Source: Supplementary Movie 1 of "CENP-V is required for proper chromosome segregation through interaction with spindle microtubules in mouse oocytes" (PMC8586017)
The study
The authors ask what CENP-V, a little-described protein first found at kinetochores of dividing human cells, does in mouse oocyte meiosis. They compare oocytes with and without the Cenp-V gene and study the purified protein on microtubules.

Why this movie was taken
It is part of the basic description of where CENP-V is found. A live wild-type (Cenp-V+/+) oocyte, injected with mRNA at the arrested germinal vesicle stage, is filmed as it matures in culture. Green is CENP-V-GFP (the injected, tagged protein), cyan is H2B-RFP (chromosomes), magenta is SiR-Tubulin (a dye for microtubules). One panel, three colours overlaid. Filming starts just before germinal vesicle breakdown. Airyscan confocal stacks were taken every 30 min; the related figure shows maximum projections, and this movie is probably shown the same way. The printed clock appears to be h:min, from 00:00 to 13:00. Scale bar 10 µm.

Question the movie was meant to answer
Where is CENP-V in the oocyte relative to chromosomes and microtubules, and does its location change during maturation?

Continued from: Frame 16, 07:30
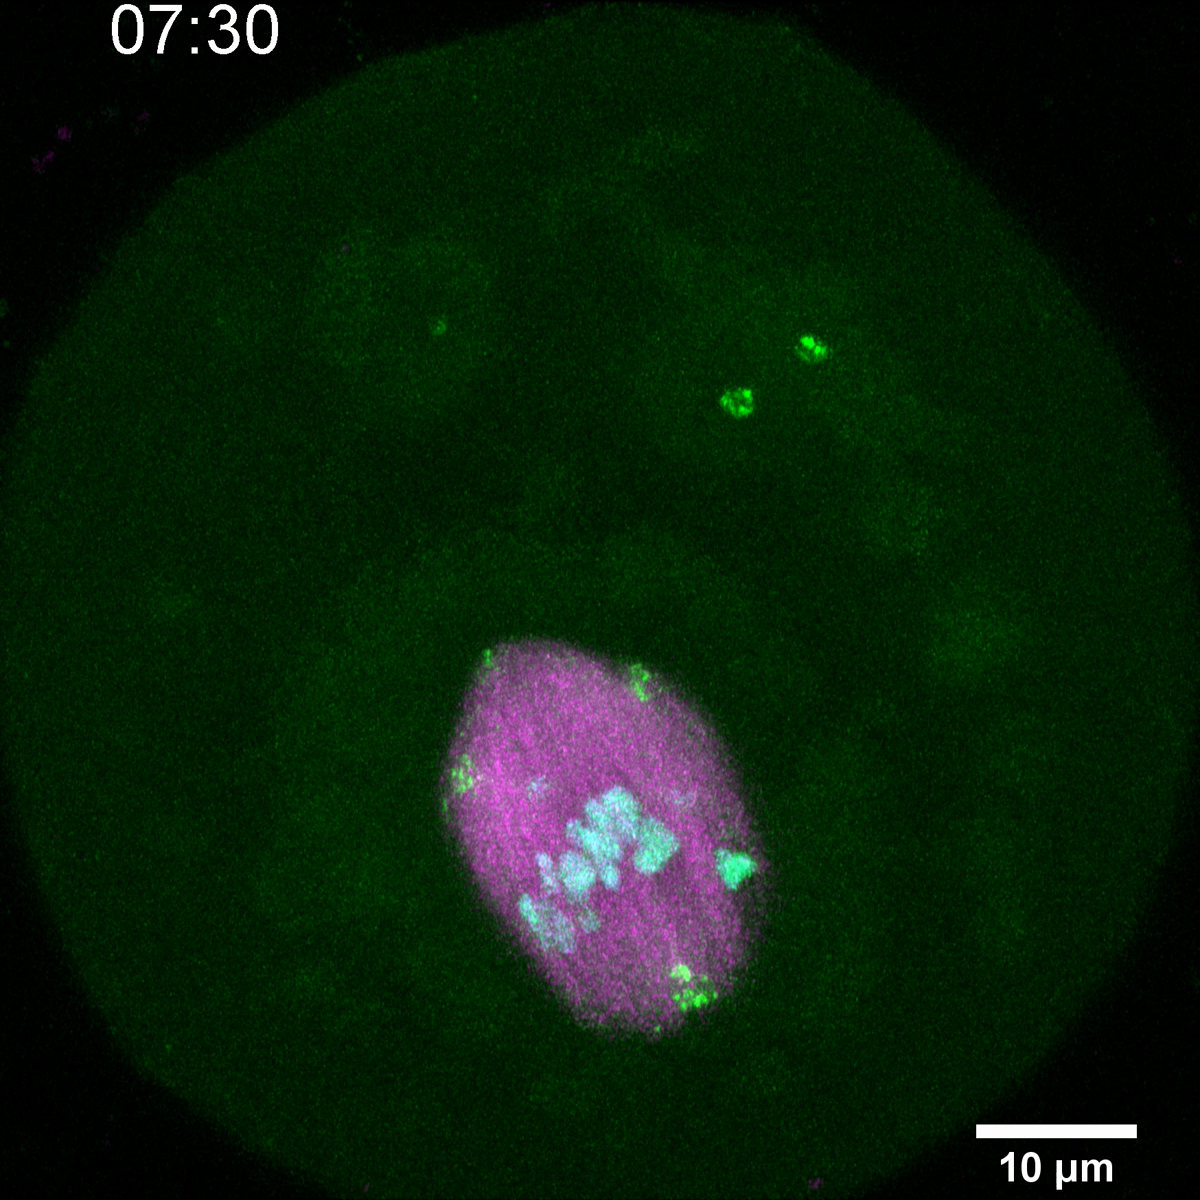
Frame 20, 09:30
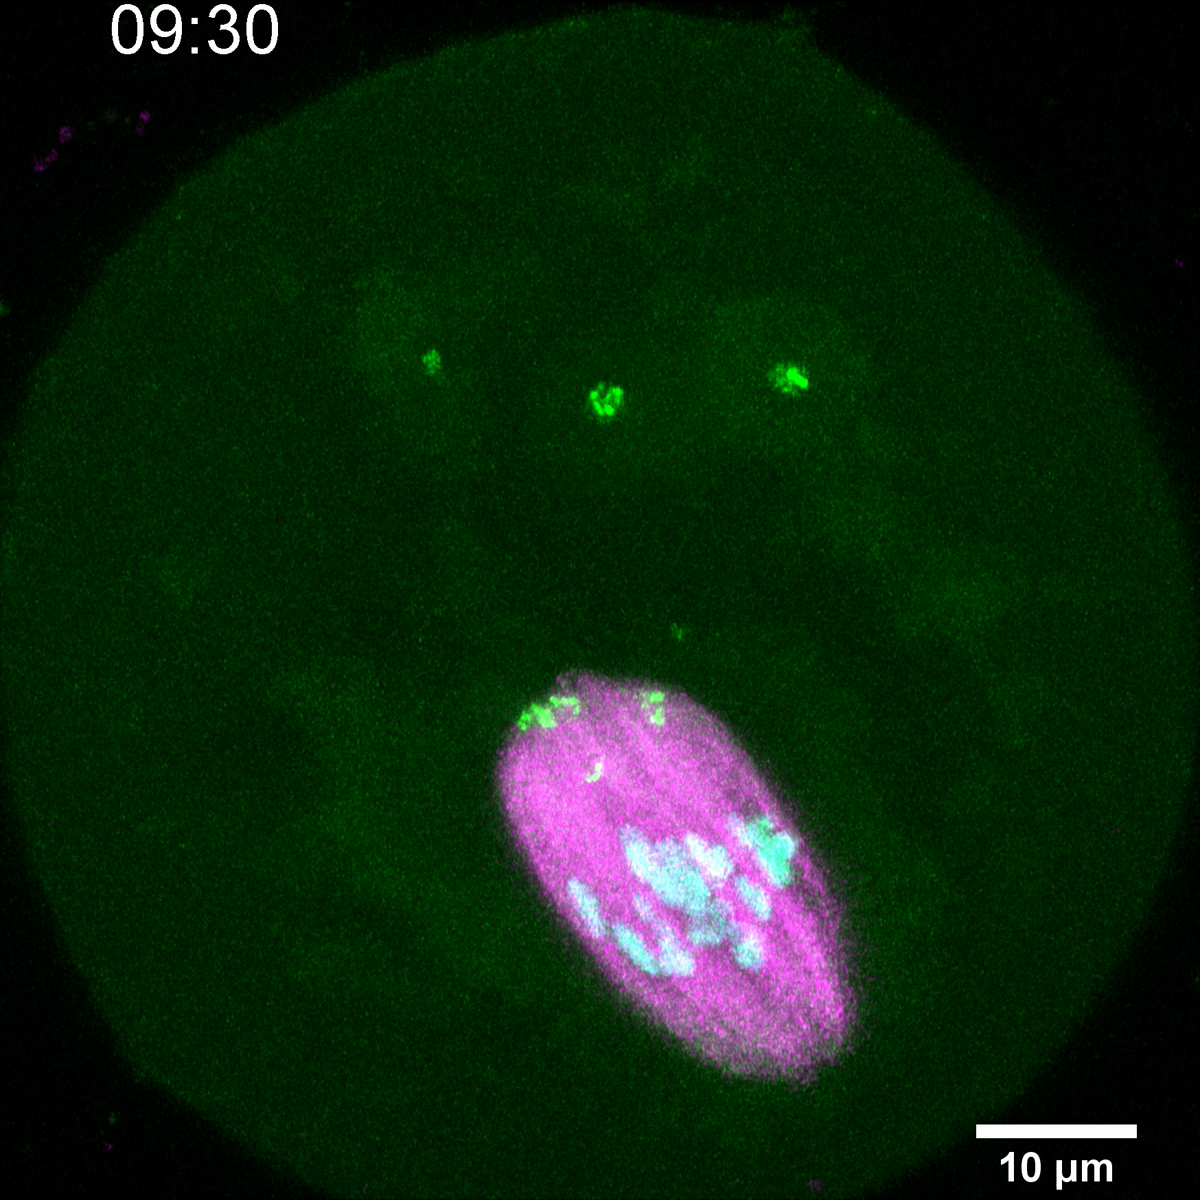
The oocyte keeps carrying its spindle outward while the bivalents have yet to form a firm plate, so it remains in late prometaphase to metaphase I. The spindle centre moved about 5–6 µm, and the leading pole is now roughly 7 µm from the cortex. Projected spindle length dipped to about 23 µm at 08:30, then rose to nearly 30 µm, which supports tilt over compaction. Tubulin also strengthened, mostly from 09:00, and fibres became clearer, suggesting denser, stabilised bundles, perhaps kinetochore fibres.

The bivalents spread across the spindle by 08:30–09:00 and partly regrouped by 09:30. Tilt broadens the belt, but flank bivalents show real misalignment. The checkpoint could still be restraining APC/C; no homologues have separated.

CENP-V-GFP stays over whole bivalents. In the spindle it has reached about 2.5 times cytoplasm and now weakly follows the brighter fibres, the first good sign that some of it is microtubule-bound. Its trailing-pole clusters merged and spread along that end, while the leading-pole cluster vanished after 08:00, through dispersal or leaving the stack. Three cytoplasmic foci persist, with a faint fourth behind the spindle; one drifted about 8 µm without joining it.

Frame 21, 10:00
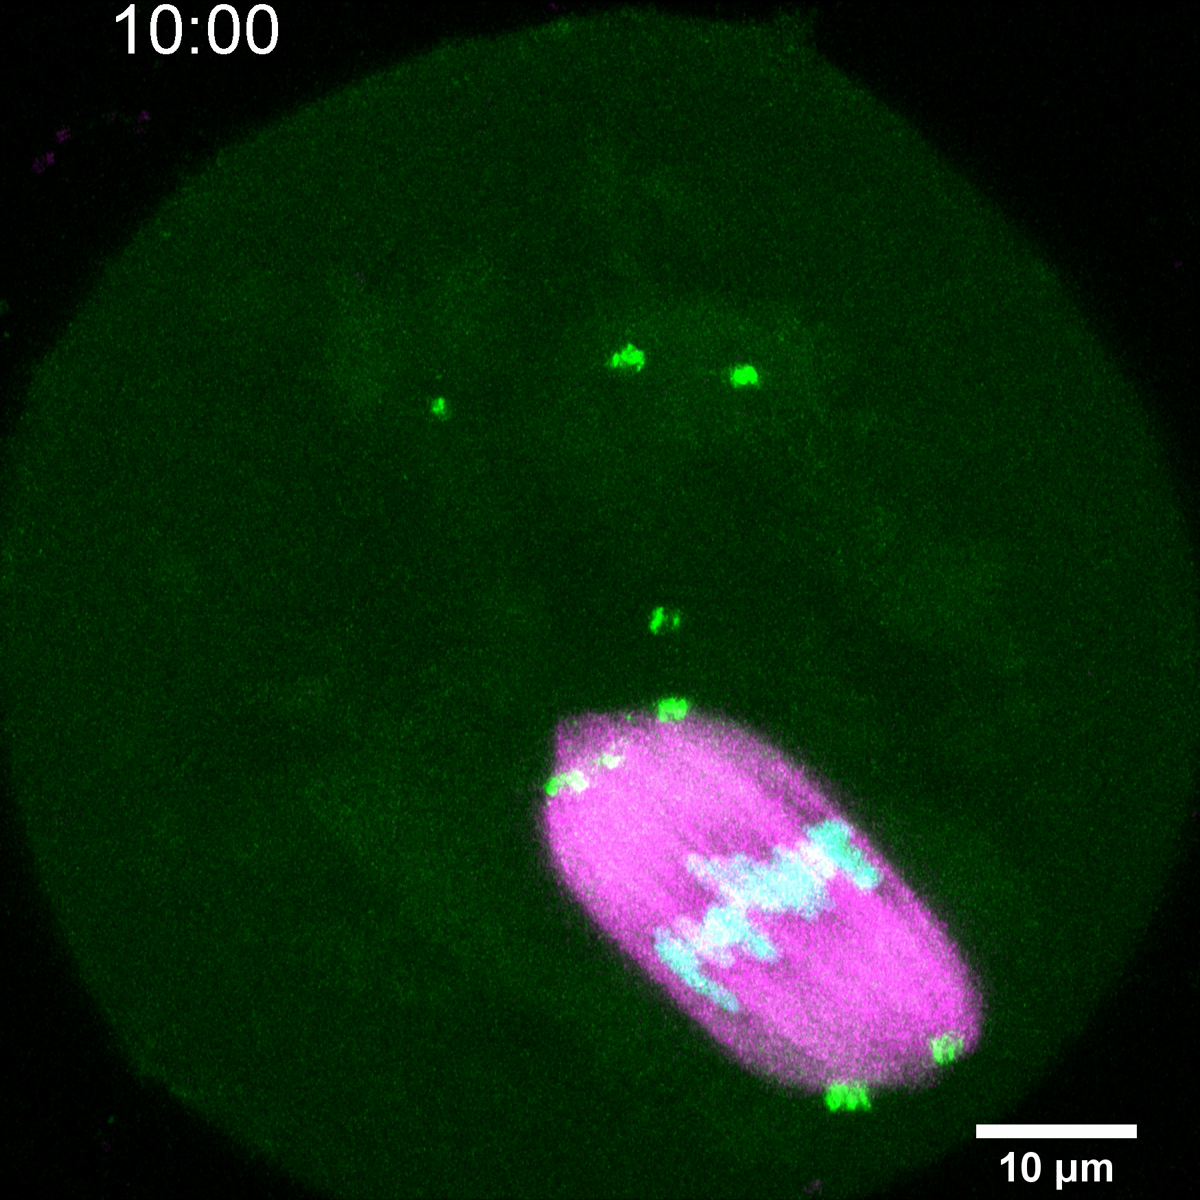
The oocyte has now assembled a recognisable metaphase I plate: bivalents scattered at 09:30 form a narrower, still ragged belt across the mid-spindle. Long flank bivalents lie parallel to the axis, as expected when homologues are pulled toward opposite poles while chiasmata hold them. Tubulin has brightened, especially in both half-spindles, fitting maturing kinetochore fibres. No homologues have visibly separated.

The spindle turned about 10° and moved about 5 µm, roughly 3 µm of it outward, leaving its leading end about 4 µm from the cortex. Projected length rose from about 29 to 32 µm, which could be less tilt, real elongation or both.

Two bright CENP-V-GFP clusters now sit at the leading pole, with others at the trailing pole, as MTOCs would. Their reappearance, with the spindle lying flatter, favours the earlier cluster having left the stack, though renewed recruitment is possible. A focus behind the spindle also brightened. CENP-V-GFP remains on bivalents. Its diffuse spindle signal is at its highest, about 2.6 times cytoplasm, lies in both half-spindles and weakly follows brighter fibres, so part is probably microtubule-bound.

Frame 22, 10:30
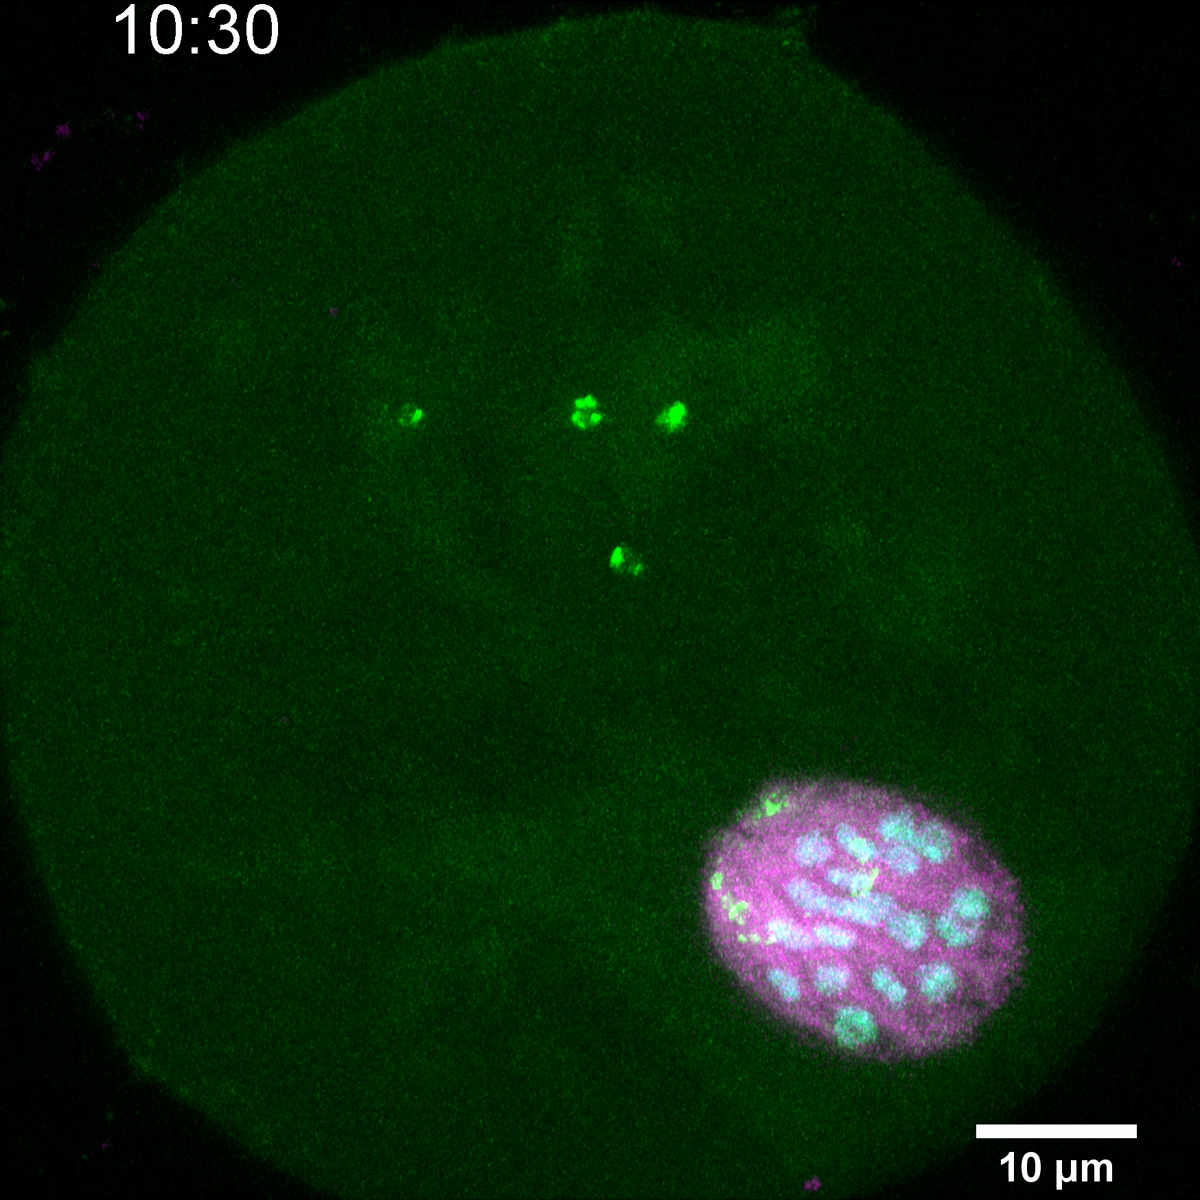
The oocyte has swung its spindle steeply out of the image plane, so we now look partly down its axis. Projected spindle length fell from about 32 to 21 µm with width near 17 µm, and the belt opened into some 16–17 separate bodies across about 14 µm, close to its earlier length. That fits 20 bivalents seen across the plate, some overlapping, rather than renewed scattering. The spindle centre moved about 7 µm, mostly outward, so the rotation accompanies migration. SiR-Tubulin dimmed by about a third, which tilt alone would not explain in a maximum projection; greater depth or real microtubule loss, as at anaphase onset, could. Homologue separation along this axis would be hidden, so anaphase is possible but not shown.

CENP-V-GFP covers whole bodies, a few ring-like, still without kinetochore dots. The diffuse spindle pool, still about 2.3 times cytoplasm, dimmed less than tubulin. Trailing-pole clusters now form a granular arc, while one cluster overlies the chromosomes, probably a pole brought into line by tilt. Four cytoplasmic foci stay free; the nearest moved about 4–5 µm away from the spindle.

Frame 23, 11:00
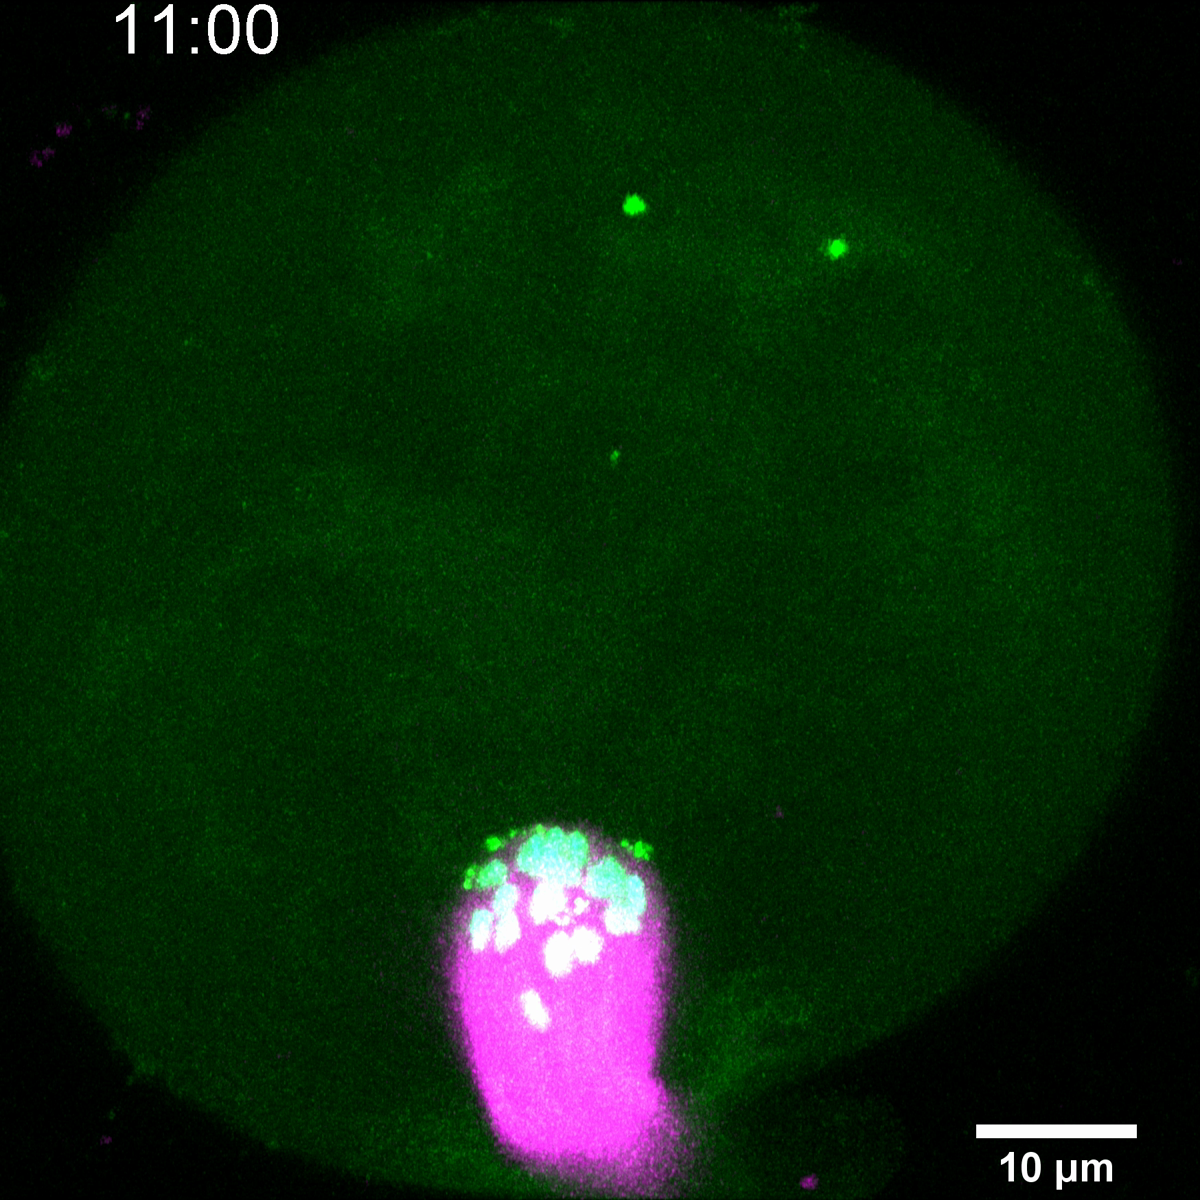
The oocyte has entered anaphase I and is probably starting to expel its polar body. The chromosomes have left their belt for a cap at the spindle's inner end, just inside the CENP-V-GFP clusters, as homologues pulled to a pole would. One body trails about 4 µm behind, perhaps a lagging chromosome. The partner set is not visible and may lie outside the field or stack. The spindle's outer end reaches the cortex beside a sharp notch, and beyond it bulges a dim, rounded lobe about 9 µm across, probably the forming polar body. APC/C-driven securin loss and separase cleavage of arm cohesin would explain the split, and in mouse oocytes the fall in Cdk1 that triggers anaphase also drives the spindle into the cortex and makes it protrude (PMC6168559).

Tubulin brightened strongly along the shaft, probably through microtubule bundling plus a shallower spindle; depth now better explains the 10:30 dimming. The spindle centre's roughly 20 µm shift suggests that the oocyte rolled.

Diffuse CENP-V-GFP on the shaft hardly rose with that tubulin, so it was not recruited to the bundling microtubules in proportion, and no distinct midzone band appears. It stays on whole chromosomes and polar clusters. Three free foci remain visible, two of them compact.

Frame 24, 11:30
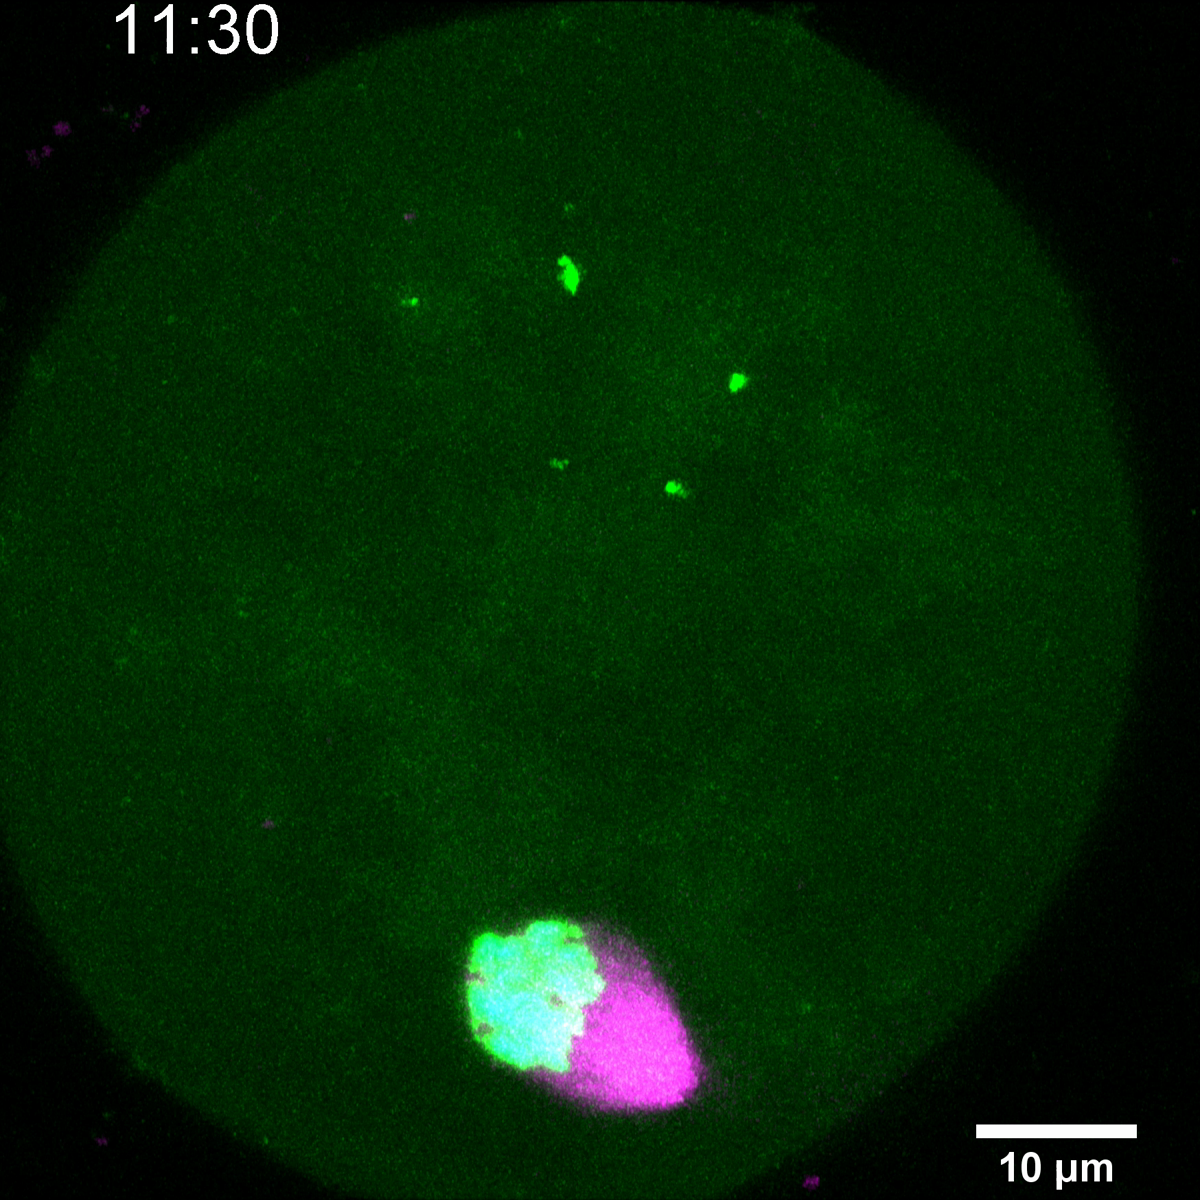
The oocyte has gone through late anaphase I and is probably in telophase I. Its retained chromosomes, a loose cap with one trailing body at 11:00, now form a lobed mass about 8 by 9 µm with no separate laggard, so the straggler probably caught up. SiR-Tubulin has left most of the chromosome side and tapers away from it, brightest toward the narrow far end. That fits a central spindle being bundled and squeezed toward a midbody, in other cells by PRC1, kinesins and an actomyosin ring. The partner chromosomes, polar body and furrow are not visible, so completed extrusion is not shown; the earlier lobe is no longer clear. The free foci and spindle shifted broadly together, which favours oocyte rolling and may put the outer half out of view.

CENP-V-GFP covers the whole mass and is too bright to compare its edge with its interior, so the halo just outside H2B may be spread of a clipped signal rather than a separate coat. Distinct polar clusters can no longer be told apart from it. In the tapering microtubules CENP-V-GFP has fallen to about 1.9 times cytoplasm and rises only mildly where tubulin is brightest, without a midbody-like focus. Five cytoplasmic foci are visible, perhaps brought into the stack by rotation.

